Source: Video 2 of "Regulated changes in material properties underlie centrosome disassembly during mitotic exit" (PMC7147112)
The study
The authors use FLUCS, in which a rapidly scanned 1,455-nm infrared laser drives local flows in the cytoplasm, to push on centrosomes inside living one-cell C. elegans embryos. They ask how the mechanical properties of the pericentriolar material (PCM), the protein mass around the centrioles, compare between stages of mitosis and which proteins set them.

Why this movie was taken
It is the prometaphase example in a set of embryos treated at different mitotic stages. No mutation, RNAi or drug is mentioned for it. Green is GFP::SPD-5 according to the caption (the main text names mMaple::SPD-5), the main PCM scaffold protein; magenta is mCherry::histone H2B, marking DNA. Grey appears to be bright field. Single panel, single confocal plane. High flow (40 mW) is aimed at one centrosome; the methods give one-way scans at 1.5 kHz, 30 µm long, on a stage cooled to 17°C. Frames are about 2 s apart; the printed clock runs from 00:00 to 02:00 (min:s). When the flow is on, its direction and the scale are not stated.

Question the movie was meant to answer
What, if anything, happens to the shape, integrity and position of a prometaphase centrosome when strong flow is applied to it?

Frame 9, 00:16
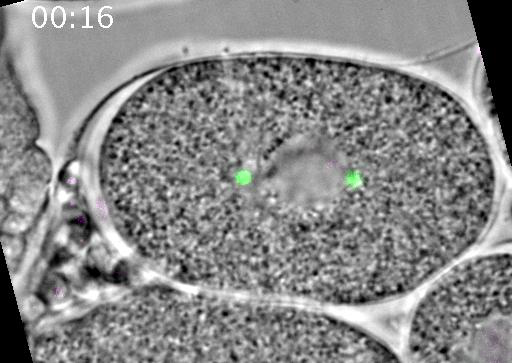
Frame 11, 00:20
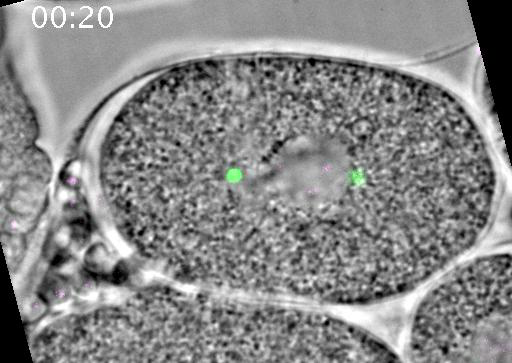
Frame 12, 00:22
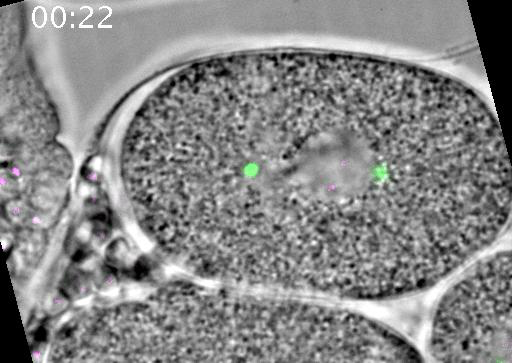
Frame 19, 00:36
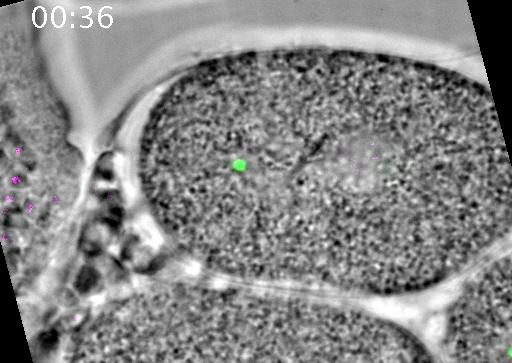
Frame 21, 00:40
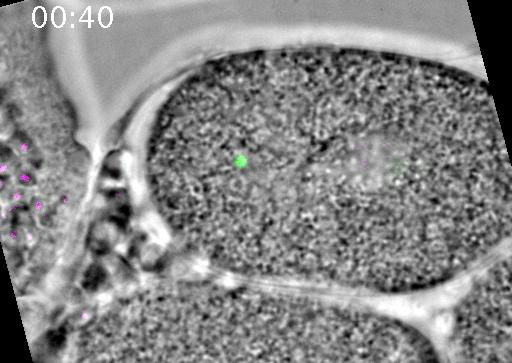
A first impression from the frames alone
One prometaphase centrosome is carried to the anterior cortex as a single body while its partner and the DNA stay behind. Frames: the anterior SPD-5 mass goes from beside the nuclear region to within about a tenth of the cell length of the anterior edge, without a tail, fragment or lasting elongation. At 02:00 the posterior SPD-5 and faint H2B are still close together near their original place. Knowledge: at this stage the poles are normally held close to the chromosomes and linked to each other. Inference: the links between pole and nucleus gave way before the SPD-5 scaffold did, which ranks the scaffold as the stronger element under this load. The flow force itself is not known.

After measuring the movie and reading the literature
Pushed centrosome leaves the nucleus in one piece
In the one prometaphase worm embryo shown, a centrosome put under strong flow left the nucleus and travelled as one visible body to the front edge of the cell while its partner stayed put, as the paper itself reports; it moved at right angles to the drawn flow, and what moved it was not tested.

What moved the centrosome was not tested: no prometaphase control without flow, with heat only, or with reduced cortical pulling exists in these files. What follows is one centrosome in one embryo.

Early in mitosis the two centrosomes of the worm zygote sit against the nucleus. Here one leaves. After correction for stage shifts, the anterior SPD-5 mass travels about 124 pixels, roughly 13 micrometres, to within about 6% of a cell length of the anterior margin; the posterior mass ends about 5 pixels from its start. In focus it stays nearly round (median aspect 1.11, maximum 1.28) with no persistent fragment, while the same measure detects stretching and fracture in movie 6 and fracture in movie 4. But the movie is one plane, the body defocuses several times, and its area and signal fall by about 40% after flow begins, so loss of material is not excluded. Late DNA position rests on one faint speck and the pale nuclear region.

The finding is not new. The paper says flow could detach the centrosome from the spindle and move it toward the cortex without deforming PCM, citing this video, and Fig S1C shows it. In the metaphase movie the treated pole moves less, and does elongate, to aspect 1.54.

The figure adds the flow direction: vertical, across the long axis. The body moved along the long axis. So 'carried' is not settled. Astral pulling after release fits, as does the one gpr-1/2(RNAi) metaphase example, whose treated pole stays beside the chromosomes; unattached centrosomes are known to separate by dynein pulling. Against it, the surrounding cytoplasm also drifts anteriorly, at 1-3 pixels per frame, and is nearly still once the body stops, as carriage would predict; a pulled aster would also drag its surroundings. That RNAi example is another stage, and my tracking did not recover the published stream. Steps of motion did not follow stage moves. I put pulling at about 45% and carriage at about 40%.

The first reader's ranking, link weaker than scaffold, is partly supported: in this embryo the link gave way while the visible scaffold held. It is not a fair strength test, because flow shears the scaffold across while the link lies along the spindle axis, and neither load was measured.

Left as new is only the measured track and its right angle to the drawn flow, which I did not find discussed in the passages read.

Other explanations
1. Carried by the flow, its side streams, or repeated re-aiming (paper's wording, first reader's reading). For: onset near laser-on, peak speed about 14 um/min near the published high flow, co-moving cytoplasm. Against: travel is orthogonal to the drawn line. About 40%. 2. Heat alone loosens the link: untested in prometaphase; Fig S1E's heat-only example is anaphase-telophase. About 10%. 3. Normal spindle elongation or centring: one-sided 124-px travel with a fixed partner argues against it, but there is no no-flow prometaphase control here. About 5%. 4. Stage drift or splice: excluded by registration; the frame 59-60 jump is a stage move with the body at the same embryo position. 5. Fragments or lost PCM out of plane: not excluded; area and signal fall.

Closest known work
Nearest: PMC7147112 (source, opened in passages): same embryo, same event, same conclusion that PCM withstands flow that detaches the centrosome. Left as new: only the measured track and its right angle to the drawn flow. PMC10627822 (opened, passages): centrosomes in enucleated embryos separate by cortical and cytoplasmic dynein pulling; also cites zyg-12 embryos. Same principle of unattached centrosomes moving apart; no flow, slower, different setting. PMC5838244 (opened, passages): aster force balance with cortical pulling; earlier stage, no push. PMC10921949, PMC12677620, PMC5829501 (search abstracts only): PCM strength and disassembly under pulling.

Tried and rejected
Whole-frame correlation failed on an argument error. Local flow tracking did not clearly recover the published stream here or in V3, V4, V6, so absence of a downward stream is not evidence; it did show leftward co-motion around the body, which counts against my reading. Speed against image position (rho 0.49) was circular and vanished with start position (rho 0.09, p 0.58, n 39). Mean speed was also the same with and without stage moves (2.5 and 2.8 px/frame). Movie 3 registration is unreliable between frames 10 and 13; only frames 13-31 are used.

